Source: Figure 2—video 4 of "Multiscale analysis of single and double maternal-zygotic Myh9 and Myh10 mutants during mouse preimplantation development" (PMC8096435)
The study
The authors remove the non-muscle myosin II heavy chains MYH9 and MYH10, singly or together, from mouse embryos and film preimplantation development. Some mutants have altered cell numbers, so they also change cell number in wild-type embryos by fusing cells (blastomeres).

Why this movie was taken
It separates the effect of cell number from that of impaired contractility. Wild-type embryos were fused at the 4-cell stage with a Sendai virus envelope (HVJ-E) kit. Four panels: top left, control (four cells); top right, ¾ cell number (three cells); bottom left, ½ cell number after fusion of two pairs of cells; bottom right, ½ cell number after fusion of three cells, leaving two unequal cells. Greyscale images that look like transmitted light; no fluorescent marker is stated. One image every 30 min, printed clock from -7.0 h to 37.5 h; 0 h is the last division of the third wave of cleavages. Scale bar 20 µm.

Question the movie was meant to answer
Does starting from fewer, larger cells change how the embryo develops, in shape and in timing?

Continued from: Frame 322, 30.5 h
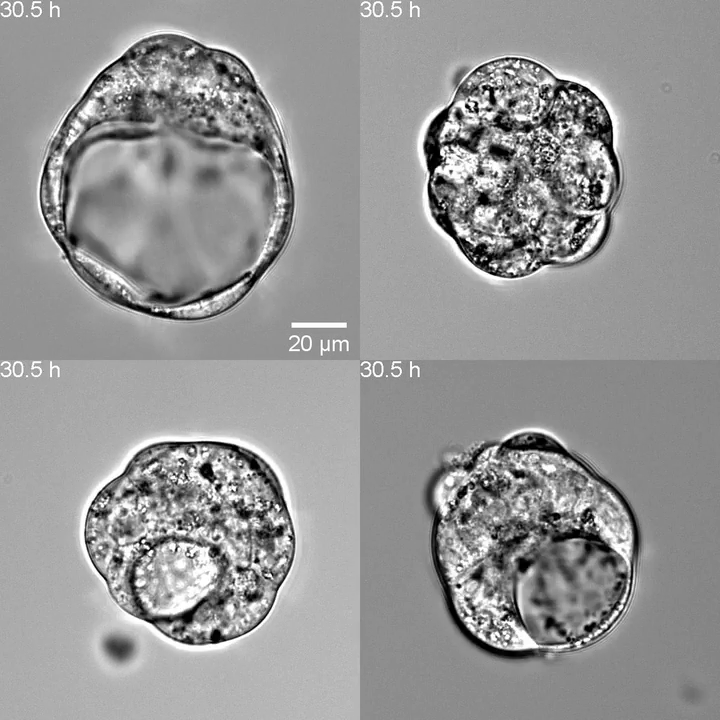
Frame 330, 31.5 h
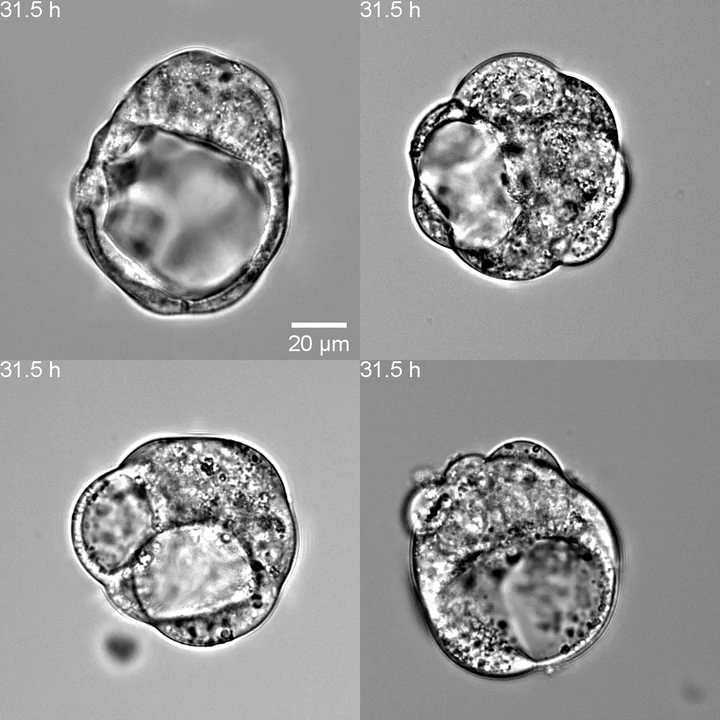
The ¾ embryo now opens a cavity, so all three fused embryos accumulate fluid: reduced cell number appears to delay cavitation rather than abolish it. Its pocket, about 26 µm wide at 31.0 h, reaches about 35 × 46 µm by 31.5 h behind a thin outer wall. Cavities here follow the apparent fifth division wave, as in the control, but one embryo per condition cannot separate division cycle from elapsed time.

The equal pair's cavity widens from about 32 to 43 µm, supporting real fluid gain over mere turning. A second compartment appears beside it by 31.0 h and swells to about 25 × 36 µm, still walled off; it is either another lumen or an intracellular vacuole. The unequal pair's cavity deepens modestly, and a darker region beside it may also contain fluid.

The control partly deflates: its profile shrinks by about 7% by 31.0 h and 17% by 31.5 h, and its cavity narrows from about 74 to 59 µm. Trophectoderm cells along one flank are thick and bulging at 31.0 h. Mitotic rounding may have loosened junctions and let fluid leak, but thickening could equally follow from lost pressure, and no furrow is clear.

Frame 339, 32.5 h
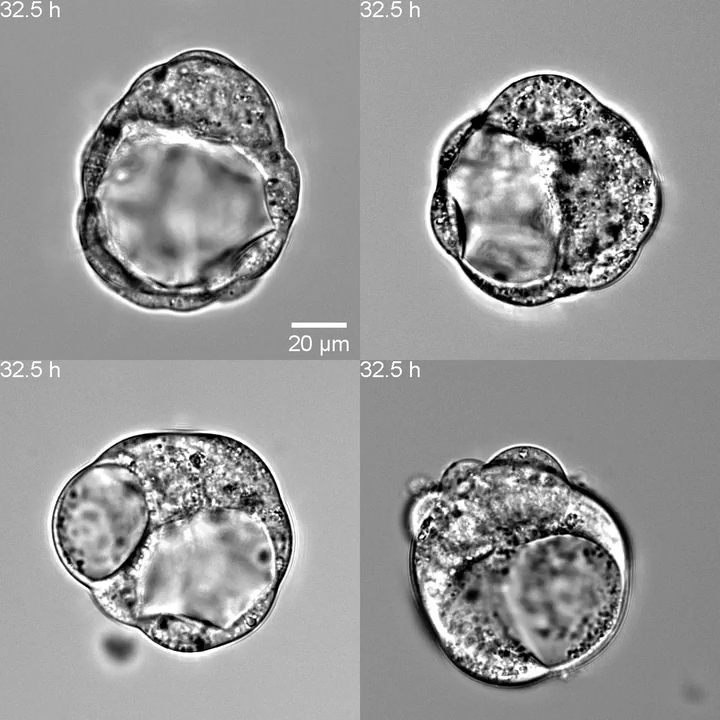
All three fused embryos now keep accumulating fluid, so their late cavitation looks like delay rather than failure. The ¾ embryo gains most steadily: its cavity grows from about 35 × 46 to 41 × 57 µm while bulging outer cells flatten and its contour smooths. Ion and water transport across a sealed outer layer probably raises luminal pressure and stretches these cells.

In the equal pair, both compartments enlarge without joining, the main one from about 43 to 49 µm wide and its neighbour to about 33 × 41 µm. The main cavity has corners where cells meet, as expected of an intercellular lumen. The neighbour stays smoothly oval inside a thin granule-studded shell. In single-celled fused embryos from the same study, which have no space between cells, fluid likewise collects in smooth round compartments, so an intracellular vacuole is the likelier reading, though not proven. The unequal pair's cavity enlarges only slightly.

The control neither refills nor shrinks much further, holding at about 60 µm across. Its outer cells remain thick and scalloped, consistent with lowered pressure after the leak or persistent cell rounding; no furrow is clear.

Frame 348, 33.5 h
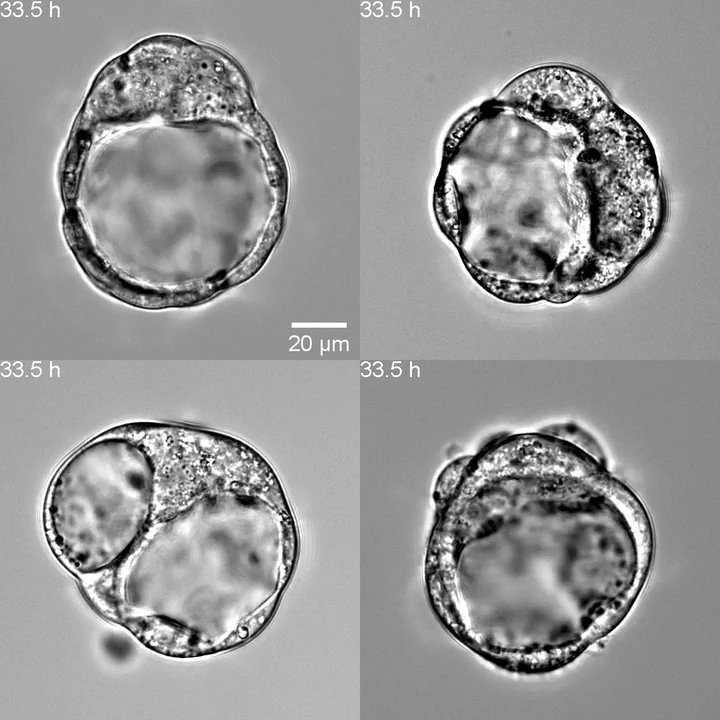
The control reseals and resumes pumping: its cavity widens from about 62 to 70 µm and the outer cells thin as their scalloped contour smooths. Refilling supports a transient leak at 31.5 h. Mouse blastocysts commonly cycle through collapse and re-expansion, and leaks around mitotic cells are one proposed cause, but no division is evident here.

The ¾ embryo's cavity also grows, to about 46 × 62 µm, pressing its inner mass thinner against one side. In the equal pair, the main cavity widens from about 47 to 56 µm and its oval neighbour reaches about 36 × 47 µm. Their wall still holds, so two compartments keep gaining fluid without sharing it.

In the unequal pair, fluid suddenly spans about 65 µm, nearly all of the change by 33.0 h. Turning probably exposes the darker region seen earlier, supporting that it holds fluid. A blurred pale seam with granules to one side runs to a corner in the outer wall. It may be a septum between two compartments, or just the border between two trophectoderm cells seen face-on across a single lumen. The small cells remain outside this mass.

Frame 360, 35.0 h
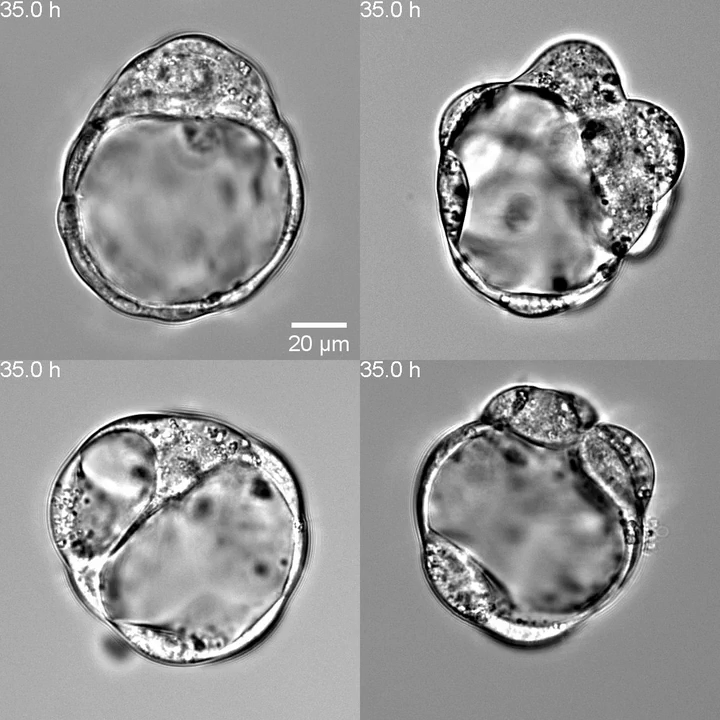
The equal-pair embryo now redistributes its fluid. Its oval compartment holds at roughly 36 × 47 µm through 34.5 h, then by 35.0 h shrinks to a pocket about 26 µm wide beside granular cytoplasm, while the main cavity widens from about 57 to 68 µm and the notch between them smooths. An intracellular vacuole probably discharged much of its fluid into the lumen; in normal mouse embryos, far smaller cytoplasmic vesicles are released between cells as the cavity forms (PMC6912163). No opening is visible, and tilting may contribute.

The unequal pair turns further, and its pale seam is lost by 34.5 h, leaving one cavity about 70 µm across. Either a thin septum opened or a cell border rotated out of view. Several wall cells thicken and bulge by 34.5–35.0 h, possibly rounding for mitosis. The outer small cells still cling outside at 34.5 h, apparently contributing little to the epithelium.

In the ¾ embryo, cells of the thick side bulge from 34.0 h, opening a deep cleft. Mitotic rounding is likely, though no furrow is clear. The cavity nevertheless grows to about 51 × 75 µm, so its seal probably holds. The control re-expands to about 77 µm, about the size it had before the leak.

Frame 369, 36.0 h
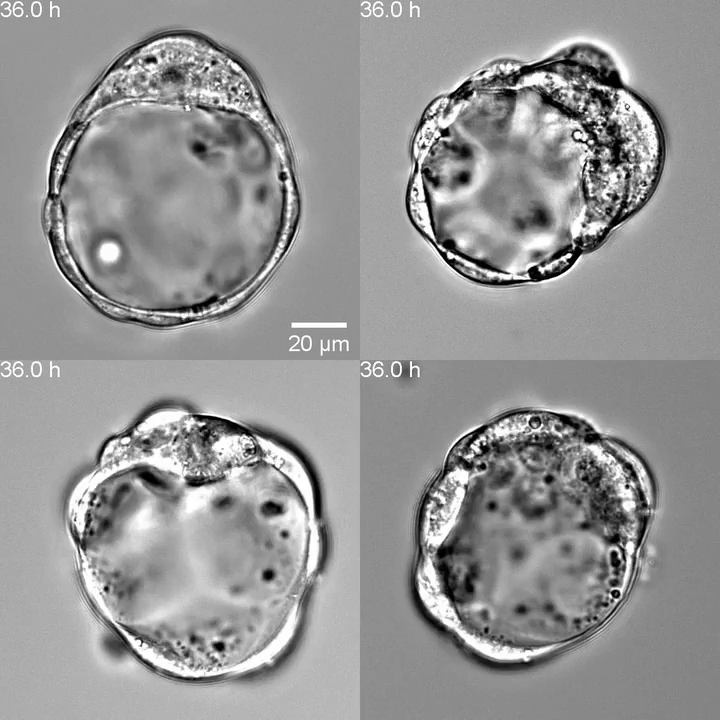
Trophectoderm cells in the unequal-pair embryo now probably divide without emptying the cavity. A lens-shaped wall cell rounds into a sphere about 27 µm across at 35.5 h, bulging into the lumen, and has flattened or left view by 36.0 h. That brief rounding suits mitosis, but the embryo also turns, so no daughters can be traced. The same turning, more than reintegration, probably hides the outer small cells.

The ¾ embryo's thick side closes much of its cleft as bulging cells spread again, supporting the mitotic rounding suspected earlier. Lobes first intrude on the cavity at 35.5 h, then it broadens to about 60 × 69 µm while shortening, so net fluid gain is unclear.

In the equal pair, the side pocket loses its boundary by 35.5 h and a single lumen about 84 µm wide shows by 36.0 h, strengthening the case that the compartments joined. The control continues inflating, to about 81 µm, its inner mass capping one pole.

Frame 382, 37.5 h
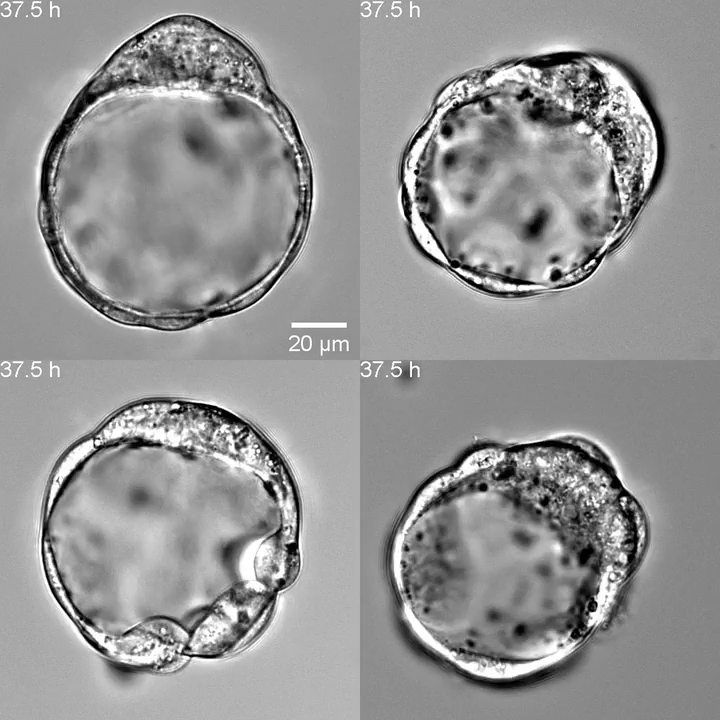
All four embryos end as expanded blastocysts, so halving cell number does not stop a few large cells from building a sealed, fluid-retaining epithelium. The control inflates to about 87 µm across its cavity, its trophectoderm stretched thin below a thick cap, probably the inner cell mass. The ¾ embryo draws in its protruding cell and broadens modestly to about 67 µm, with a crescent-shaped thick side.

In the equal pair, a wall cell about 23 µm across looks rounded at 36.5 h, and by 37.5 h adjacent trophectoderm cells round up and bulge into the lumen. Mitosis is likely, though no furrow is clear and turning contributes. The cavity stays near 83 µm, so the seal probably holds. One unequal-pair wall cell bulges outward at 36.5 h and flattens by 37.0 h, leaving a thick granular side. Branching pale seams cross its lumen at 37.0–37.5 h, as expected of trophectoderm borders seen face-on, so the seam seen at 33.5 h may never have been a septum.

Cavities became clear about 5.5–8 h after the control's, suggesting delay, but single embryos and unmarked lineages limit that conclusion.

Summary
Mouse embryos partition a fixed volume by cleavage, pull their cells together by balancing cortical tension against adhesion, then pump fluid behind a sealed epithelium. Fusion at the 4-cell stage gave three or two larger cells, which still divided in the third wave (-3.0 to 0.0 h). Contacts began to spread from about 2.5 h, with compaction uneven by 6.5 h. From 9.0 h in the control to about 13.0 h in the equal pair, the fourth wave loosened every embryo as cells rounded for mitosis, and all had recompacted by 19.5 h. Apparent fifth waves followed from about 20 h (control), 21.5 h (¾), 23–24 h (equal pair) and 23.5–26.5 h (unequal pair). Cavities were clear at about 23 h in the control, 28.5 h in the unequal pair, 30 h in the equal pair and 31 h in the ¾ embryo. The control partly deflated at 31.0–31.5 h and refilled. All four were expanded blastocysts by 37.5 h, probably by ion-driven water entry, as in normal embryos.

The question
The movie answers partly. Fewer, larger cells still cleave (-0.5 h), compact (19.5 h) and build blastocysts (37.5 h), so shape development is largely preserved with intact myosin genes. Fusion keeps genome and cytoplasm in proportion, which probably helps: double-sized embryos with doubled genomes reach blastocyst, while double-sized diploids mostly fail (PMC12800424). The fused embryos contain larger building blocks and had smaller or thicker-walled cavities than the control at 32.5 h. Timing differs more: their cavities appeared about 5.5–8 h later. Delay did not scale with cell number, because the ¾ embryo was last. Lengthened cycles cannot explain it alone, since the gap from the start of the fifth wave to a clear cavity ranged from about 3 h (control) to 9.5 h (¾). Single embryos, tilting, raised ploidy and possible effects of fusion treatment prevent a firm conclusion.

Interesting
1. The equal-pair embryo grew a smooth oval compartment beside its lumen (31.0–34.5 h), which shrank as the main cavity grew. A large cell may store fluid in a vacuole, then discharge it; single-celled fused embryos in the same study fill similar round compartments. Moderately sure of fluid transfer, less of its being intracellular; membrane labelling and a fluid-phase dye in 3D would decide.

2. Larger cells tended to cycle more slowly: in the ¾ embryo small cells divided 11–11.5 h after birth and a large one after 12 h, against 12.5–13 h or more in the equal pair and about 14 h in triple-volume daughters. Volume or extra genomes may slow the cycle. Low to moderate confidence, because the control's first-born cells also waited about 13 h; track histone-labelled nuclei, and change volume by removing cytoplasm without altering ploidy.

3. Small cells clung outside the unequal pair's cavitating mass (30.5–34.5 h). Size mismatch might let softer or tenser cells be excluded, or they may be dying or fragments. Their origin from the unfused cell is a guess. Label that cell before fusion, then measure surface tension, polarity and viability.

